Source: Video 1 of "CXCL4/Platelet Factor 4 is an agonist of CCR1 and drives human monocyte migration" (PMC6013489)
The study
The authors test how human monocytes and the human monocytic cell line THP-1 respond to chemokines, and through which receptor, using filter migration assays and live imaging in a TAXIScan device.

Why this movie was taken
It is the CCL2 condition of a THP-1 set that also has a CXCL4 movie and an unstimulated movie. The label in the frames reads "CCL2-induced migration". A monocyte CCL2 movie (Video 4) also exists; file order and cell size point to THP-1. Cells are lined up at one end of a microchannel 5 µm deep, and 1 µl of 1 µM CCL2 is added at the other end, 260 µm away, at 37 °C. The cells crowd the upper edge, so the chemokine side is presumably the bottom (not labelled). Single panel, greyscale camera images, no fluorescent marker. The paper does not explain the small rectangles in the channel. One image per minute; printed clock 00:00'00 to 01:59'00 (read as h:min's). Scale bar 100 µm.

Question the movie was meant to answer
Do THP-1 cells move in a CCL2 gradient, and if so how, in what direction and with what shape?

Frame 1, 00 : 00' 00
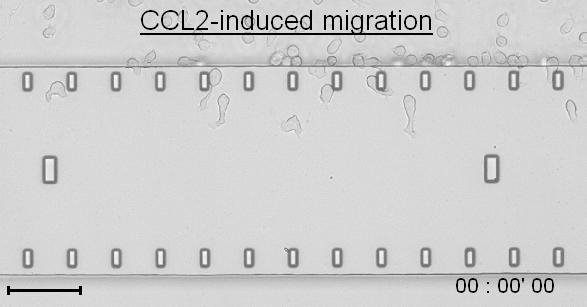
The cells are THP-1, a human monocytic leukaemia line used as a stand-in for blood monocytes, which leave vessels and crawl toward sites that release CCL2. In other work, THP-1 migration to CCL2 needs CCR2 and Gi signalling [PMC4231309]. Signalling such as PI3K concentrates at the front of migrating monocytes, although PI3K itself is dispensable for migration [PMC3355119]; actin assembly drives the front, while RhoA and myosin II contract the rear. Here CCL2 should diffuse from the far, presumably lower, end, so the test is whether cells polarise and travel down the channel. With no marker, only cell outlines report this.

Most cells are still in the loading area, many rounded, about 15 µm wide and crowded against the entrance. To enter a 5 µm gap they must flatten and deform, and a few straddle the edge with part of the body inside. Roughly nine others are already in the channel, the deepest about 90 µm in, while the far half is empty. The unstimulated movie also starts with several cells just inside, so presence alone is no sign of a response. Polarity is more telling: several cells here have a broad body toward the entrance and a narrow process, giving a length of about 50 µm, toward the presumed source, whereas unstimulated cells are compact. That process could be a leading protrusion or a trailing tail; one frame cannot decide.

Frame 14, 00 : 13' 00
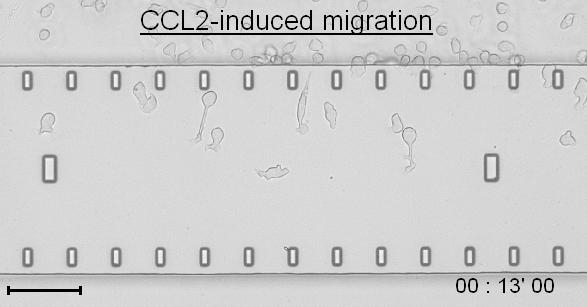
The THP-1 cells are crawling into the channel toward the presumed CCL2 source, and the earlier ambiguity is resolved: in the cells followed, the narrow process is a leading protrusion. One bulb-shaped cell extends it ahead, its tip forking and regathering, while the rounded body follows about 45 µm in 13 min, roughly 3–4 µm/min. Actin assembly probably advances the tip and myosin contraction pulls the body after it, though neither is visible.

Shape varies. A newly entered cell instead has a small spread front and a long tail reaching back toward the entrance, suggesting slow rear release. The deepest cell advances to about mid-channel, then slows and spreads sideways, perhaps reorienting in a weakly read gradient.

Nearly all the tracked cells move down, at about 2.7 µm/min net on average, and a few more have entered, but most remain in the loading area. Individual shape changes and unequal progress argue against passive flow alone. In the unstimulated movie, the few cells inside make no net progress over the same 13 min. The early direction therefore depends on the stimulus, as far as one control movie can show.

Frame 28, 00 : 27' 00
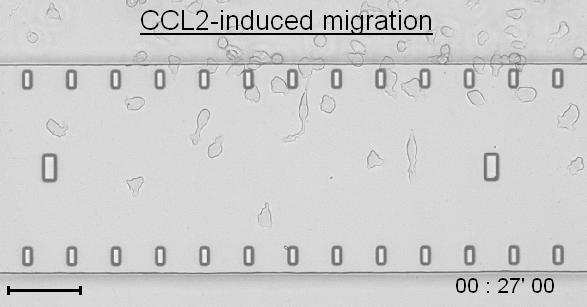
The THP-1 cells keep moving toward the presumed CCL2 source, but each one alternates between pausing and advancing. The deepest cell stays sideways for about 5 min, pushes out competing lobes, then elongates down the channel and covers about 55 µm in 9 min. This supports the earlier guess of reorientation: probably one actin-rich protrusion outcompeted the others. A cell that separated from a neighbour travels about 110 µm in all, mostly in the first 7 min.

The bulb-shaped cells progress less. In one, the tip barely advances while the body closes up by about 25 µm, consistent with an anchored front and a contracting rear. Another becomes a spindle as its body shifts forward into the process.

Recruitment continues, with cells in the channel rising from about 13 to 18, though several near the entrance are rounded or nearly stationary and one drifts slightly back. The response is directional overall but uneven, perhaps because receptor levels, adhesion or confinement differ between cells.

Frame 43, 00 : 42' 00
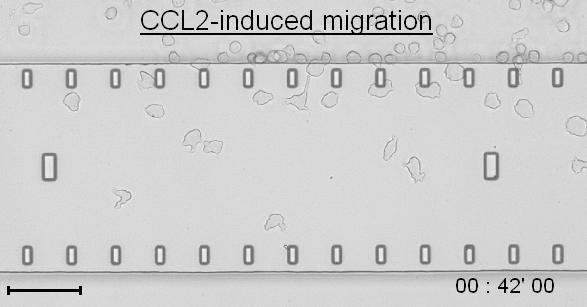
The THP-1 cells stay motile, but their advance toward the presumed CCL2 source has largely stalled. Averaged over tracked cells, net progress falls from about 1.5 to 0.1 µm/min, while movement in all directions, reshaping included, barely drops. The deepest cell gains only about 10 µm in 15 min, repeatedly splitting into two lobes and regathering, as though no protrusion wins. One mid-channel cell moves sideways and back, and another retreats about 35 µm toward the entrance. The bulb-shaped cells shorten as their bodies close up on their tips; one briefly touches a neighbour, then separates.

The long process near the entrance withdraws by about 45 µm, mostly after 34 min, leaving a spread lobe whose thin tail still reaches back to a rounded neighbour at the edge. A leading protrusion therefore does not commit the cell to advance.

Recruitment has nearly levelled off, at about 19 cells inside, while those outside become rounder and fewer straddle the edge. The gradient may be flattening, or CCR2 may be desensitising or saturated; outlines cannot separate these. Cells in the CXCL4 movie slow over the same minutes, which makes a shared cause plausible. Continued reshaping with little net progress suggests weakened directional guidance more than lost motility, although the rounding outside hints at reduced activity there.

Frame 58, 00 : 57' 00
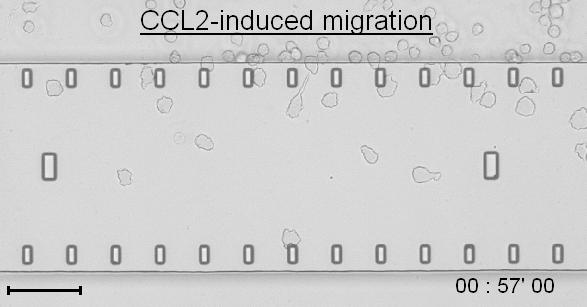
The THP-1 cells keep reshaping, but most no longer translate this into progress toward the presumed CCL2 source. The deepest cell is the exception: it gains about 20 µm and reaches the far row of posts. Meanwhile another deep cell retreats roughly 25 µm, two near the entrance slip back, and a mid-channel cell travels sideways. A neighbouring cell sends out competing points before one long, thin process wins, but this points across the channel and its body hardly follows. Polarity is therefore still established without consistent guidance, which supports weakened directional sensing, whether from a flattening gradient or receptor desensitisation.

Two newcomers squeeze in at about 46–50 min, one on either side of the same post, so recruitment has not ended. The spread lobe near the entrance fills into a bulb with a tail reaching back; by 53 min a gap separates this tail from the rounded body at the edge, confirming two cells.

One of two touching cells rounds and at 54 min is abruptly a faint disc about 30 µm wide; a minute later only a small ring, about 15 µm across, remains. Such sudden loss of contrast is what rupture would produce, so it has probably lost membrane integrity and died, though nothing here tests viability.

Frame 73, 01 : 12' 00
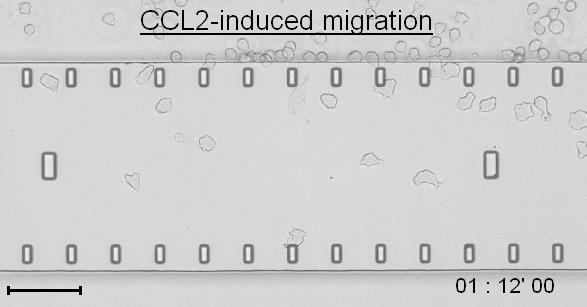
The THP-1 population is now mostly moving without getting anywhere. Mid-channel cells keep changing outline yet shift only about 5–15 µm in 15 min, and the deepest cell churns its edge beside the far post without passing it. The cell that had polarised across the channel loses most of that process and becomes an arched, sideways-spread shape. Protrusions still form but rarely persist, consistent with weakened guidance; a flattened gradient and receptor desensitisation remain indistinguishable.

Two recent entrants show that the response is not exhausted. One frees itself from a post and becomes compact deeper inside. Another slides past a neighbour, touching it for several minutes, then sends a narrow process with a spread tip toward the presumed source, gaining roughly 35 µm. Later arrivals may still have responsive receptors, though this is a guess. Two cells near the entrance go the other way and withdraw across the edge, one by about 61 min and the other by about 69.

The bulb with the tail keeps its elongated shape until 71 min and is a pale ghost of that shape at 72, while the earlier ghost's ring persists. It has probably lost membrane integrity too, this time without rounding first, so cell death may contribute to the fading response.

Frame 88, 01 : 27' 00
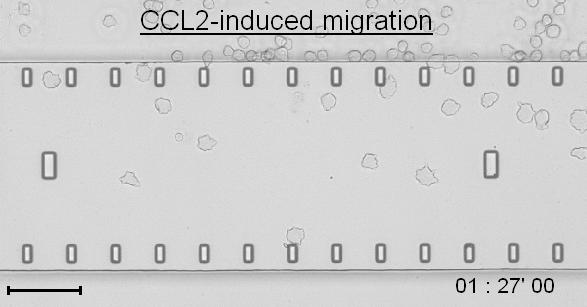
The THP-1 cells are losing polarity: their edges stay active, but few hold a front and a rear. Most mid-channel cells end within about 5–10 µm of where they began. The arched cell shows this best, becoming a triangle, briefly pointing back toward the entrance, then settling into a jagged, roughly round outline on the same spot. Protrusions probably still assemble actin, but none is stabilised long enough to pull the body. In other work, monocytes with Gi blocked behave similarly, protruding actively without migrating in any direction [PMC3355119], so such activity need not mean the cells still read the gradient.

The recent entrant with the narrow process closes its body onto the tip within about 5 min, touches its neighbour, then edges some 15 µm toward the presumed CCL2 source. Another cell, after 80 min, travels about 20 µm, mostly sideways, then rounds up. Both weaken the guess that later arrivals are strongly responsive.

No clear new entry follows, and one cell at the entrance slips back across the edge. The newer ghost breaks up within a minute, by 73 min, into faint fragments and a small round remnant that then persists, supporting death. Fading gradient, receptor desensitisation and declining health all remain possible.

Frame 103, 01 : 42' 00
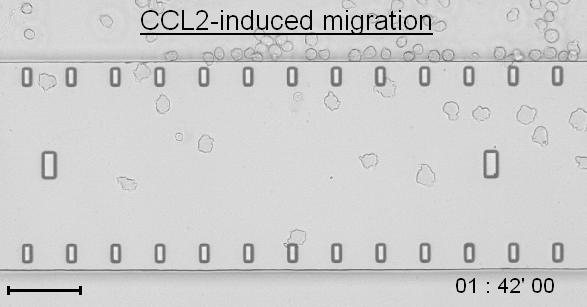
Directed movement has not gone completely: a few THP-1 cells still creep toward the presumed CCL2 source. One of the two touching cells slides past its partner, separates after about 98 min and gains about 20–25 µm, roughly 1.5 µm/min. At 100 min a thin process points ahead of it, but this has mostly shortened 2 min later. A nearby cell drifts a similar distance, down and sideways, without a lasting front. This is about half the early speed.

Most others remain in place while reshaping. A mid-channel cell bristles with points around its whole edge at about 92 min, then becomes a smoother ovoid on the same spot, and the deepest cell still has not passed its post. Such all-round activity suggests that competing actin protrusions are no longer biased to one side.

Two cells straddling the entrance withdraw and become compact and round outside. No clear full entry occurs, although one cell there pokes a thin process inside at the end. A residual gradient, or less-desensitised receptors in some cells, could explain the stragglers; random motility could too.

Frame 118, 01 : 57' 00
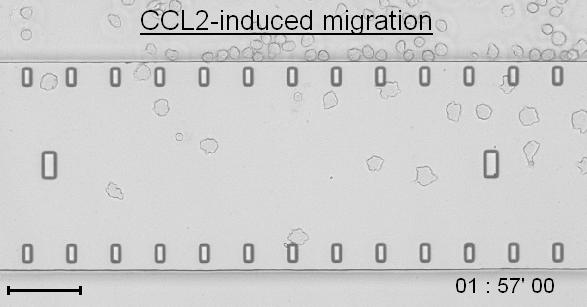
One more THP-1 cell completes its entry, so the system can still polarise and squeeze into the gap almost two hours in. The thin process seen at the last note broadens into a lobe that runs along one side of a post, reaching about 30 µm inside by 107 min and 40 µm by 109. The rest of the body clears the edge at about the same time, but the cell gains less than 10 µm more and ends ragged beside the post. Fast front extension, probably by actin assembly, leads the entry, yet no sustained migration follows.

The straggler that separated earlier forms a process, withdraws it by about 107 min, and makes another after 112 min. It ends teardrop-shaped, narrow end toward the presumed CCL2 source, about 25 µm further on, so its protrusive machinery still works and some guidance may persist.

Most others make little progress. One neighbour smooths into a nearly perfect disc, suggesting quieter edge activity; another drifts about 20 µm, mainly sideways; the deepest cell still churns beside its post. Averaged over tracked cells, a slow drift of about 0.2 µm/min toward the source remains, roughly a tenth of the early rate. In the unstimulated movie no cell is left in the channel by this time, so CCL2-exposed cells at least stay inside.

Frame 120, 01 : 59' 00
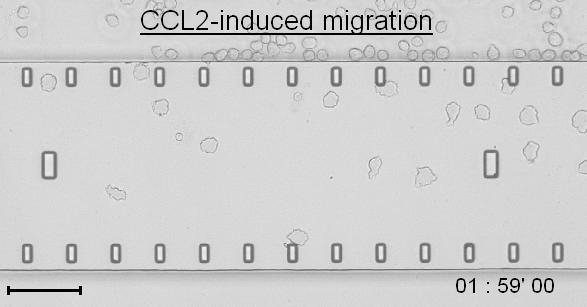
The THP-1 cells can still polarise in the last two minutes: two that lacked a clear front each push out a narrow process toward the presumed CCL2 source. A roughly pentagonal mid-channel cell starts a small process by 118 min and is drawn out by 119, its tip about 10 µm further on. A cell nearer the entrance becomes a teardrop in the same time. Their bodies hardly move, so this is probably local actin-driven extension before any pull from the rear.

The straggler does the reverse, its narrow process shortening to a blunt tip with little gain in position. The smooth disc turns angular, so its quiet edge was temporary. Fronts therefore form and collapse within minutes.

Two new fronts facing the source hint at residual guidance but could be chance. No new cell enters, and the deepest cell remains beside its far-row post, so recovered polarity has not restored net migration by the end.

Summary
THP-1 cells crawl by extending a front, probably through actin assembly, and pulling the body after it, probably through myosin contraction. In other work, their migration to CCL2 needs CCR2 and Gi signalling [PMC4231309]. At 0 min, about nine cells were already inside, several with narrow processes toward the presumed source. Over 0–13 min tracked cells advanced about 2.7 µm/min net on average. By 27 min about 18 cells were inside, pausing and advancing unevenly.

By 42 min entry and progress had largely stalled, and some cells retreated or moved sideways. One cell reached the far posts by 57 min and stayed beside them. Through 72–87 min most others kept reshaping without sustained travel. Two became faint ghosts, at 54 and 72 min, and had probably died. Late motility was patchy: a straggler crept at about 1.5 µm/min, one cell entered after 102 min, and fronts still formed and collapsed at 118–119 min.

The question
Yes, for roughly the first half hour. THP-1 cells move in this condition, and early movement is mainly down the channel. Moving cells typically lead with a narrow process and trail a broader body, although spindles, lobed fronts and long tails also occur. By 72–119 min most are rounded or jagged and make little net progress; only one visible cell reaches the far row.

The unstimulated movie supports CCL2 dependence. It too starts with several cells just inside, but they make no net advance in the first 13 min; some later elongate and move about, yet all leave by about 56 min and none replaces them. This is one movie per condition, and the source side is unlabelled. THP-1 cells also advanced toward 1 µM CCL2 in the same type of assay in another study [PMC6036231]. CCR2 dependence here needs receptor blockade.

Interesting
First, guidance fades before motility does. Net progress falls from 1.5 µm/min (13–27 min) to about 0.1 (27–42 min), while total speed, reshaping included, stays near 2.4 µm/min until 57 min and only then falls to about 1.2. The fading is clear; its cause is not. THP-1 cells in the CXCL4 movie slow at the same time, hinting at a shared cause such as a flattening gradient or declining health. Yet monocytes in their own CCL2 movie still hold long processes down the channel at 119 min, though they advance little. CCR2 desensitisation or saturation is also possible, but in monocytes CCR2 recycles fast enough to keep them responsive [PMC3355119]. Testing would combine a fluorescent tracer of similar diffusivity, surface CCR2 measurement and renewal of the gradient.

Second, a front can extend without lasting advance. One long process near the entrance withdraws about 45 µm by 42 min, and a late entrant extends 40 µm inside by 109 min, brings its body in, then stops. Weak adhesion, insufficient contraction or a nucleus resisting the 5 µm gap could limit follow-through. The uncoupling is fairly certain; the mechanism is a guess. Actin, myosin and nuclear labels, ROCK inhibition and different channel depths would test it.

Third, two cells lose contrast within a minute and leave small round remnants, still present at 119 min. One becomes a wide disc first; the other fades in its elongated shape. Membrane rupture is probable, and the remnants, about 10 µm wide at the end in the first case, might be nuclei, though this is speculative. Propidium iodide, a caspase reporter and a DNA dye, compared with unstimulated cells, would test this.

